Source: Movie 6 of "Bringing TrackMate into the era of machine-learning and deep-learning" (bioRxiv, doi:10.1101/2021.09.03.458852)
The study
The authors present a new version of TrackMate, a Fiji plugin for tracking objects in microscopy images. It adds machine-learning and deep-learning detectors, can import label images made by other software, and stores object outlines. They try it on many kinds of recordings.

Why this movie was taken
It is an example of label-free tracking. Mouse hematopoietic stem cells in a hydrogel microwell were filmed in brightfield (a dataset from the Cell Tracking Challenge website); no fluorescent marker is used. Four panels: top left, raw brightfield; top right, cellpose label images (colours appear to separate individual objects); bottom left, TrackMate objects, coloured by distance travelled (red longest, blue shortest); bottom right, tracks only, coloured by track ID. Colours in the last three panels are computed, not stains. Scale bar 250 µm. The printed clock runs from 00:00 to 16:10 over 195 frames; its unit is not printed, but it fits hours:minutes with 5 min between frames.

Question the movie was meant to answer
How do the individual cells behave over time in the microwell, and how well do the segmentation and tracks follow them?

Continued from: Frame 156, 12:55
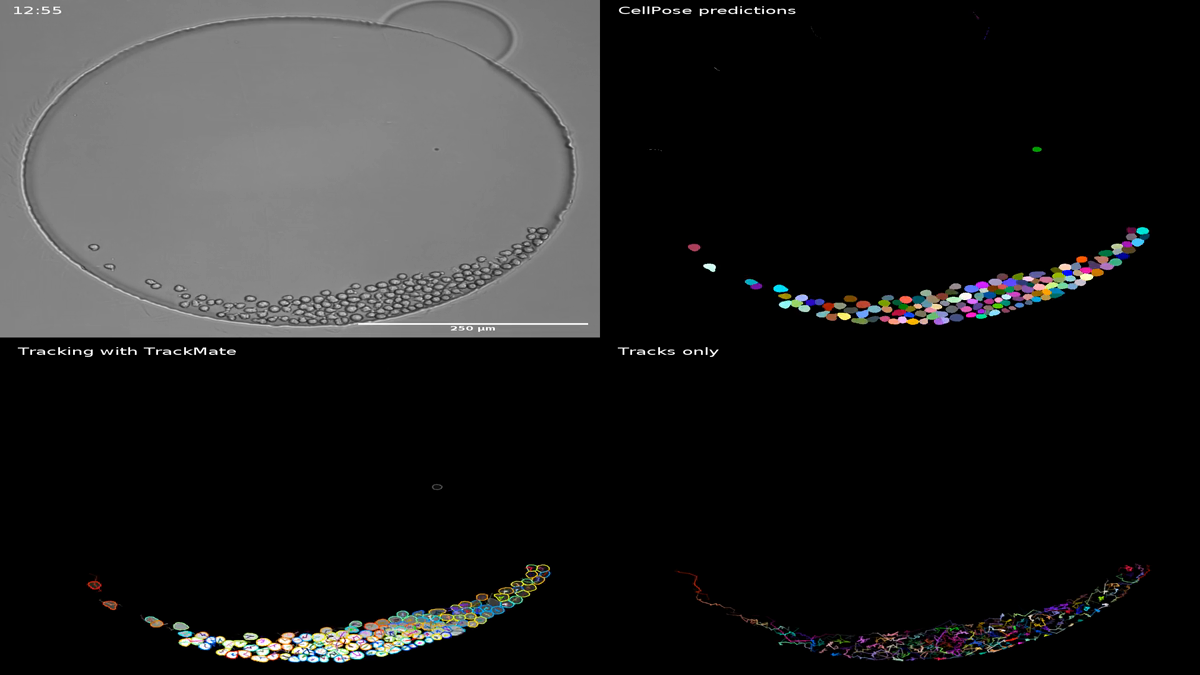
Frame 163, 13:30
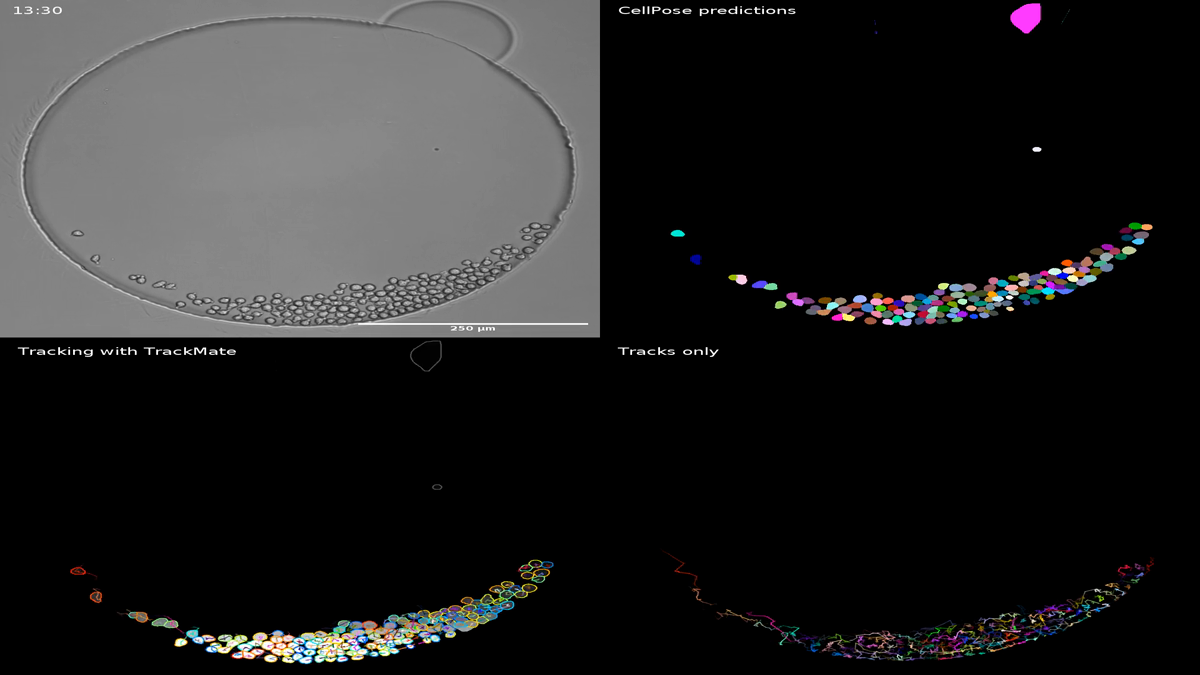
More cells are leaving the looser end of the crescent, so exploration there has spread beyond a lone wanderer to a file of six. The two cells that touched at 12:55 advance together, about 20 µm, still in contact and at 13:15–13:25 joined by a short stretched process. Weak adhesion, probably through the tail of the front cell, or a shared lane could hold them together. Behind them, two more cells separate from the crescent. Most of these leaders are tailed or elongated rather than round, as expected for polarised, amoeboid crawling.

The sister starts moving by about 13:05, while the wanderer stays nearly paused until roughly 13:05–13:10 and then makes most of its advance, about 25–30 µm, by 13:25. These staggered runs widen their spacing, which weakens my earlier impression that they keep a set distance.

The opposite tip shifts only slightly outward, in the other direction along the wall, and again does not fit common flow. In the crowd, a large round cell pinches into a dumb-bell at 13:25, another division. The wanderer now sits where its TrackMate line ended at 12:55, so that link holds, although the large false object beyond the rim is kept again.

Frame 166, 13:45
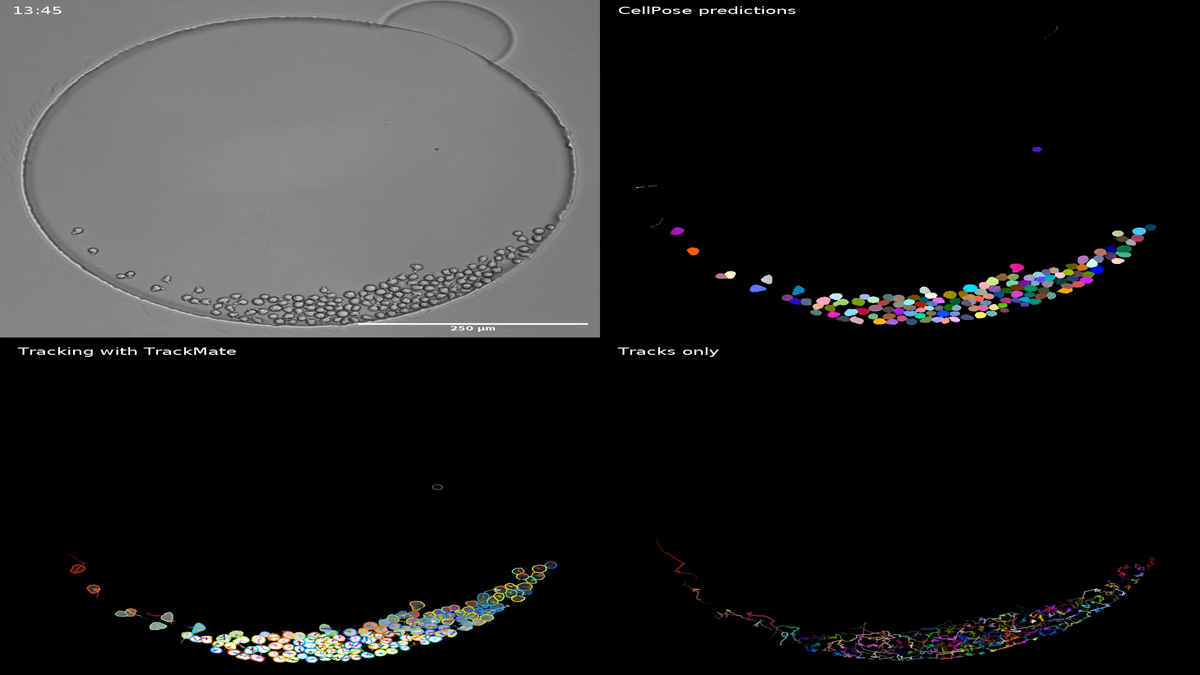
The file of leaders keeps its run-and-pause rhythm, with the pauses falling at different times in different cells. The wanderer is now nearly stationary after its last run, while the sister closes part of the gap by roughly 10–15 µm, mostly after 13:35. The touching pair moves outward about 13 µm in steps: the front cell leads first, the two stretch apart at 13:40, then the rear cell catches up. Contact that stretches and closes again suggests adhesion is weak at most, though attraction or a shared lane would look similar.

The next two cells also come apart and end up staggered across the file, tailed and polarised. The crescent's edge behind them draws back slightly, widening the gap. One cell now protrudes from the crescent's inner face, so loosening is not confined to the ends. The opposite tip thins but barely advances.

On the inner face toward that tip, a large round cell turns two-lobed at 13:40 and by 13:45 is two small cells in contact, so division continues while the ends disperse.

TrackMate drops the false object beyond the rim at 13:35, while Cellpose still labels it, and ignores new wall slivers near the wanderer.

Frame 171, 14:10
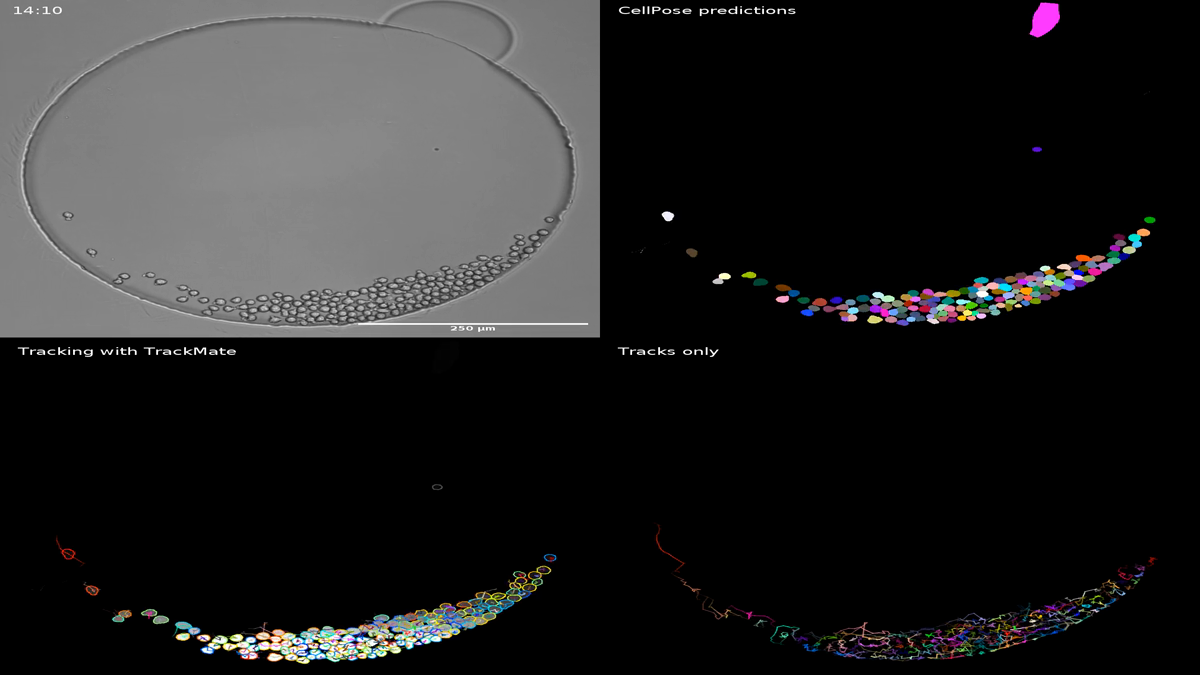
The leading cells are still taking turns to move. The wanderer creeps about 10 µm until 14:00, shifting onto the floor away from the wall, and rounds up at 14:00. It then turns outward and covers about 20 µm in ten minutes, nearly 2 µm per minute, its fastest run of this trip. The sister wobbles in place, so their spacing nearly doubles, further weakening any idea of following at a fixed distance. A slow phase, rounding and then a run with a fresh trailing tail suggest that the wanderer re-formed its front in a new direction.

The touching pair swivels but barely advances; its wall-side cell stretches out and shortens again while staying attached. The two cells behind it, apart at 13:45, meet by 13:55 and then stay close. At the crescent's edge, several more cells loosen into a straggling group.

The opposite tip is no longer idle: its end cell advances steadily along the wall by about 14 µm, away from its neighbours and opposite to the leaders, which again excludes a common flow.

In the crowd, one large round cell has probably been replaced by two small ones by 14:00. TrackMate's line for the wanderer again agrees with where it went.

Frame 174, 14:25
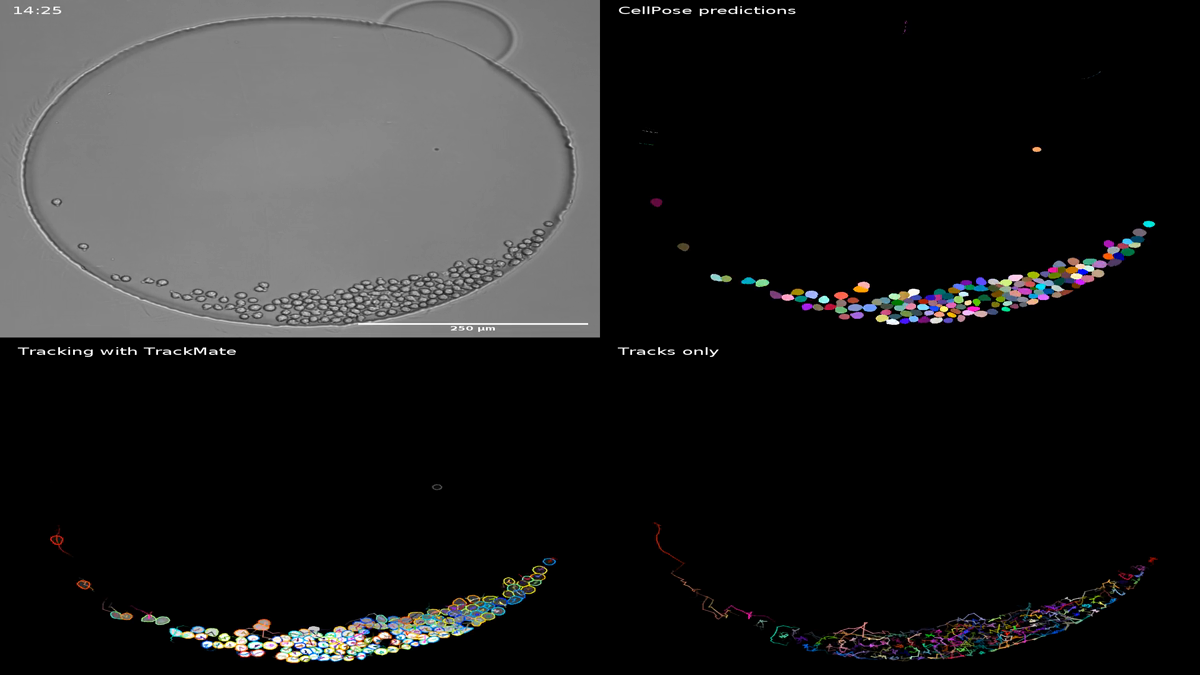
The crescent is loosening at its wanderer-side end: about a dozen or so cells spread into a sparse group, and a gap opens behind them, strongest on the inner face. Two tailed cells, already touching at 14:15, leave that face together and stand off over the floor by 14:25. They are small neighbours travelling in contact, not one large cell, so they show loosening rather than a division.

The wanderer makes its longest run yet, roughly 30 µm outward in fifteen minutes. More than half comes in the last five, above 3 µm per minute, with a tail trailing behind it. The sister starts only after 14:15 and gains about 14 µm. The touching pair realigns along the wall without much advance, while the next two cells stay close to each other. These different timings support independent motility, perhaps with weak adhesion. The opposite tip slips back about 8 µm, so part of its recent advance was not held.

Near the gap, two neighbouring cells are now conspicuously large, round and tail-less, and are probably approaching mitosis.

The wanderer's TrackMate line again anticipates its path, as does a short line already drawn where the inner-face cells emerge.

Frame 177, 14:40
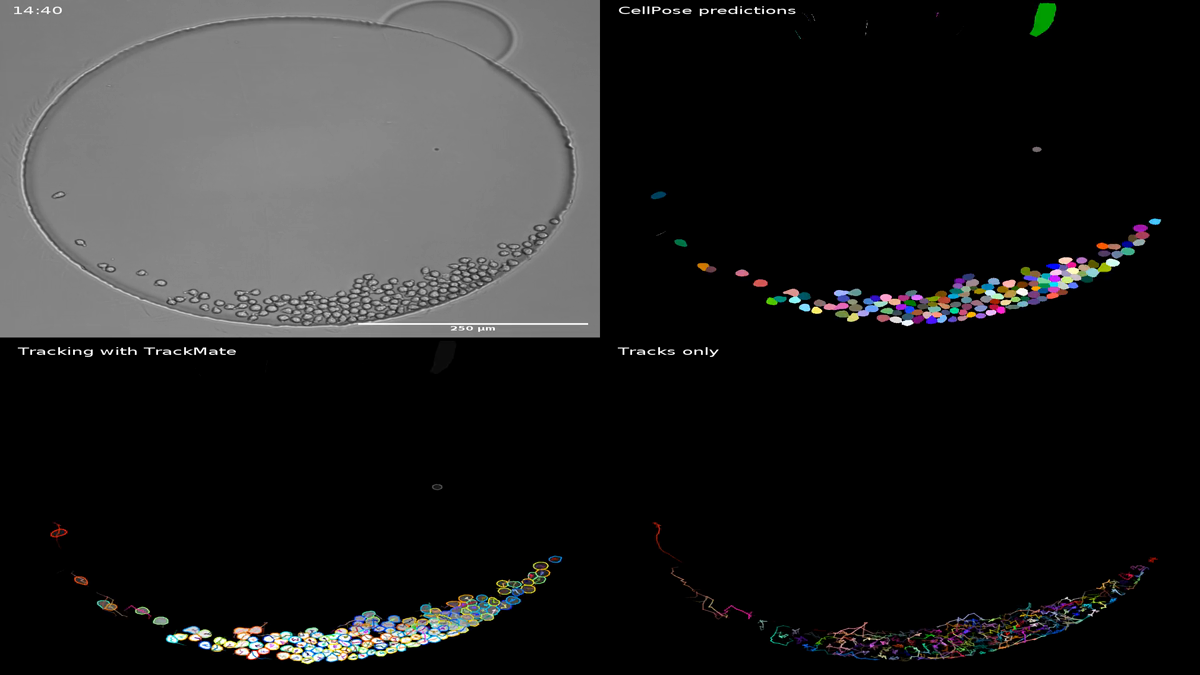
The touching pair now takes its turn to move. It travels outward about 25 µm, well above 1 µm per minute, while staying in contact, and closes on the sister, which advances less than 10 µm. Moving together fits weak adhesion or a shared lane equally well. Behind the pair, the two loosely associated cells separate because the front one advances and the rear one stays.

The two inner-face cells give the best view of adhesion so far. At 14:30 they pull apart but remain joined by a thin strand longer than a cell radius, each tapering toward it; they then settle back side by side toward the loose group, still linked. Their rears, rather than broad contacts, probably hold them, and the link is elastic enough to let each crawl. Similar strands join several cells in the loose group. Two large round cells nearby stay tail-less and still, probably before mitosis.

The wanderer slows, gaining roughly 12 µm, and by 14:40 is elongated with a tail behind it, so front–rear polarity persists through this slower advance.

The opposite tip cell edges outward about 7 µm, recovering what it had lost. The false object beyond the rim flickers faintly back into TrackMate.

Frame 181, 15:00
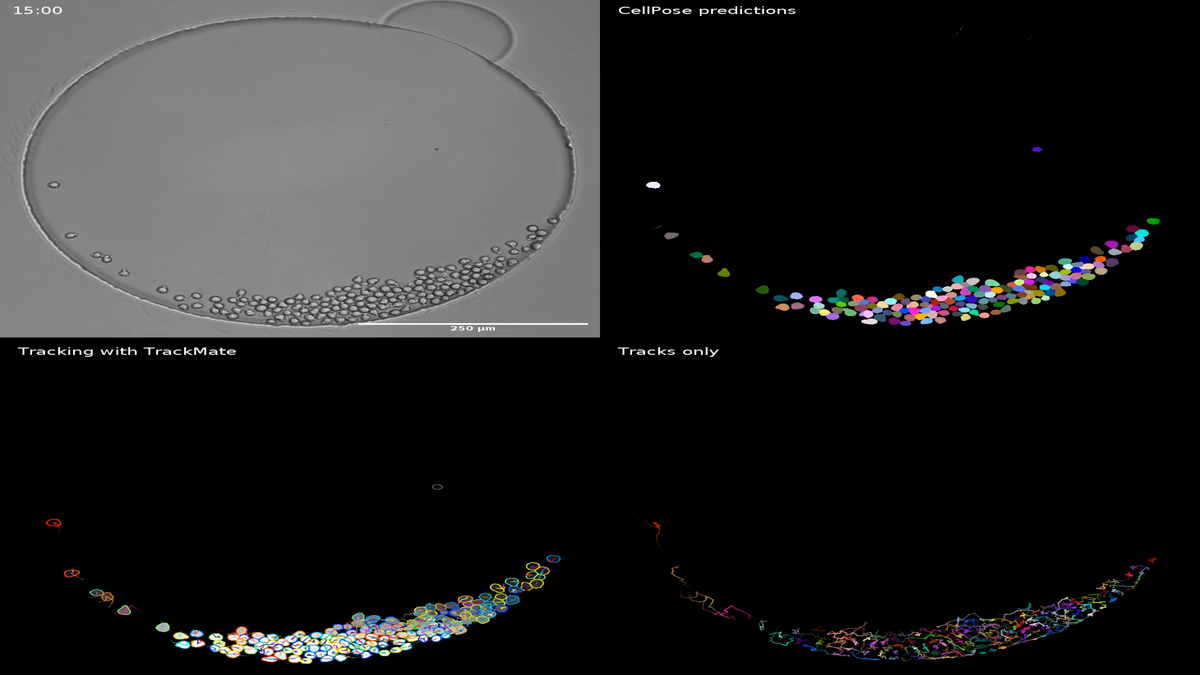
The whole file of leaders now steps outward, each cell on its own schedule, while the crescent's edge behind it draws back. The touching pair and the wanderer gain most, each about 20 µm, and the sister about 17 µm, mainly after 14:50. The pair stretches along its line of travel but does not part for long. The front one of the two loosely associated cells advances about 15 µm, mostly by 14:50, and keeps roughly its distance behind the pair. Its former companion stays behind and settles toward the wall. Their parting shows that their association was brief.

The wanderer advances mostly by 14:50, then slows and rounds up, consistent with polarity being built and lost.

Since the crescent's edge retreats and the opposite tip simply holds the position it had regained, drift does not explain the outward movement. A bump on the inner face at 14:50 is reabsorbed.

One of the two large round cells in the loosened part of the crescent divides at 14:55, leaving two small daughters pressed together, and another cell nearby splits at 15:00. About 147 cells are present.

TrackMate follows the separated cells and drops the false object beyond the rim.

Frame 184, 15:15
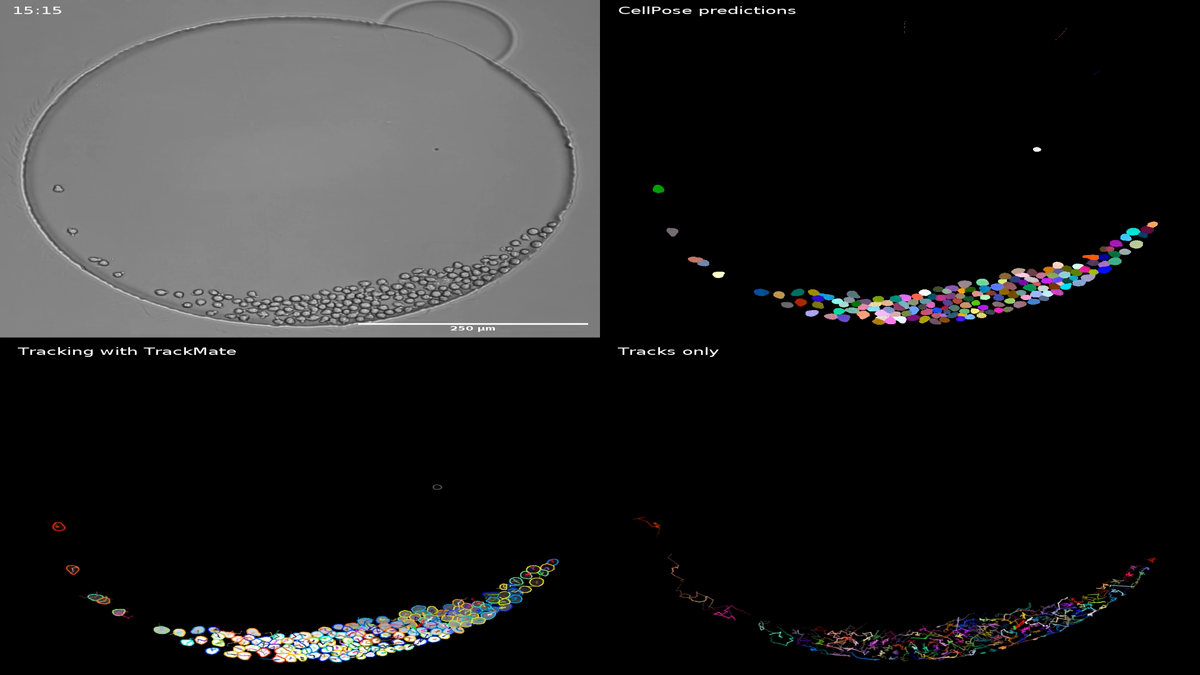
The leaders have mostly paused, so this quarter hour shows the resting half of their run-and-pause cycle. The wanderer stops advancing and, after 15:10, shifts about 10 µm back and away from the wall, turning from compact to tailed, probably as it forms a new front. Its TrackMate line already extends toward the wall, predicting that this step will soon reverse.

The sister creeps outward only a few µm. The touching pair eases back toward the wall without separating, its front cell joined to the rear one by a narrow process at 15:10. That fits weak adhesion but does not prove it. The cell behind them wobbles back, then gains about 7 µm after 15:05, while its former companion stays put.

In the loosened part of the crescent, the second of the two large round cells is replaced at 15:05 by two small cells in contact, ten minutes after its neighbour divided. Such closeness in time could reflect a shared history as sisters, or chance.

At the opposite tip, the end cell slips back about 6 µm and neighbours close up behind it in a narrow, crowded column, so that end has tightened rather than extended. No false object beyond the rim appears in TrackMate.

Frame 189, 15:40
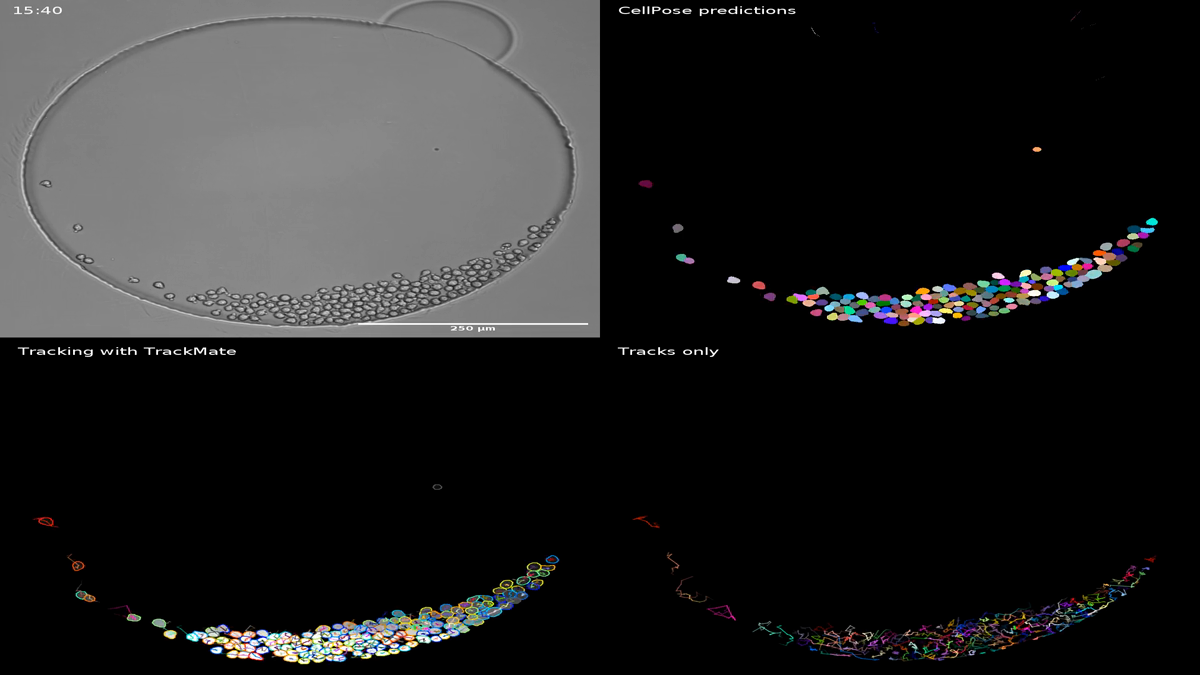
The leaders are active again but move in different directions, so each cell is steering itself. The wanderer waits until about 15:30, then elongates and moves roughly 12–14 µm toward the wall and outward in ten minutes, above 1 µm per minute. It reverses its earlier retreat, as its TrackMate line foretold. The tailed shape before the pause ended fits a new front forming, though the signal that sets it is unknown.

The touching pair gains about 15 µm outward, mostly by 15:35, and stays together. The sister ahead barely moves, shifting some 5–8 µm off the wall.

The cell behind the pair first edges outward, then turns at about 15:20 and crawls some 20 µm back toward its former companion. They remain apart, so this need not be renewed attraction. Opposite movements in neighbouring cells again argue against flow. TrackMate draws the turn as a sharp loop, without losing the cell.

The opposite tip stays put, but just behind it a large cell against the wall divides. It is single at 15:25 and two adjacent small cells at 15:30, so this end too is filling by proliferation rather than by migration alone. A second large round cell stands beside them.

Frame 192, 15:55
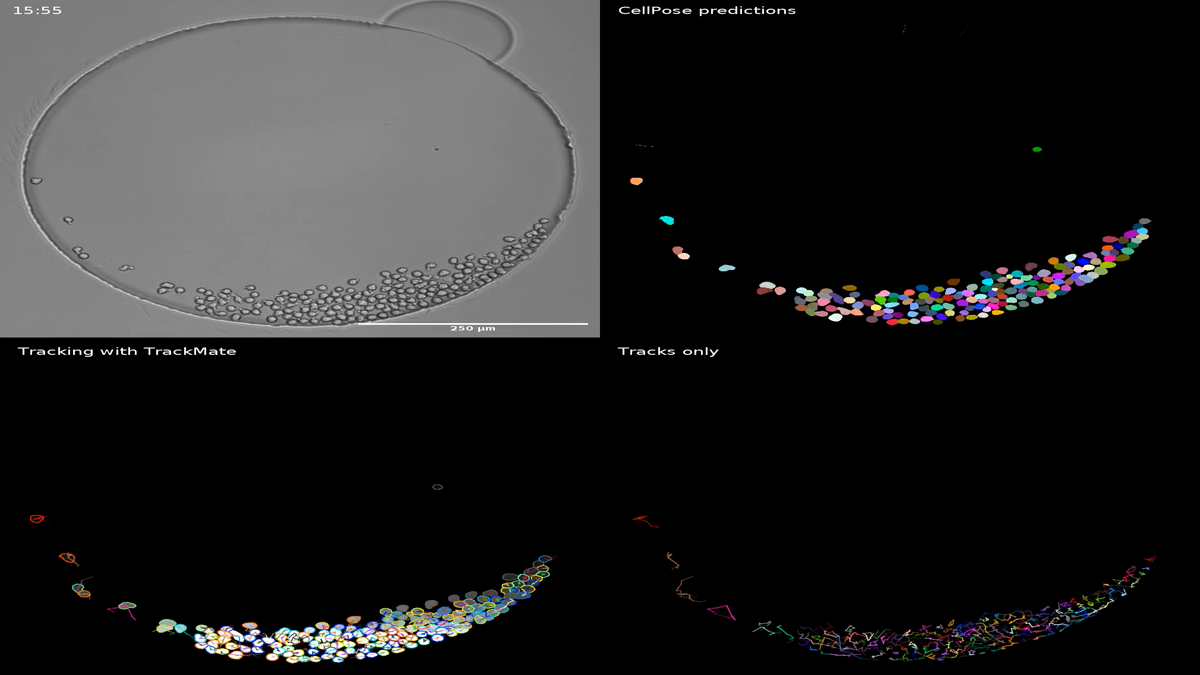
Most of this interval is quiet, then after 15:50 many cells step at once. The sister moves outward about 14 µm in five minutes, near 3 µm per minute, and the cell behind the touching pair about 20 µm, near 4 µm per minute, both elongating. The latter thus abandons its return, while its former companion shifts toward the crescent and joins one or two edge cells, so their recent approach was not lasting attraction. The pair creeps on in contact. The wanderer advances, slips back, then steps forward almost to the wall.

The crescent loosens too: a cleft opens near its wanderer-side end, inner-face cells spread apart over the floor, and the opposite tip cell steps about 8 µm off the wall. Across the population the typical step rises from about 3 to 5 µm, the largest of the recording, but with no common direction, and the well itself does not shift. That excludes drift or simple flow. A brief disturbance, or a longer gap between these two images, would enlarge all steps in this way, so the jump may not mean faster crawling.

Some inner-face objects lose TrackMate's distance coding in this last step, probably because larger jumps in a crowd break links.

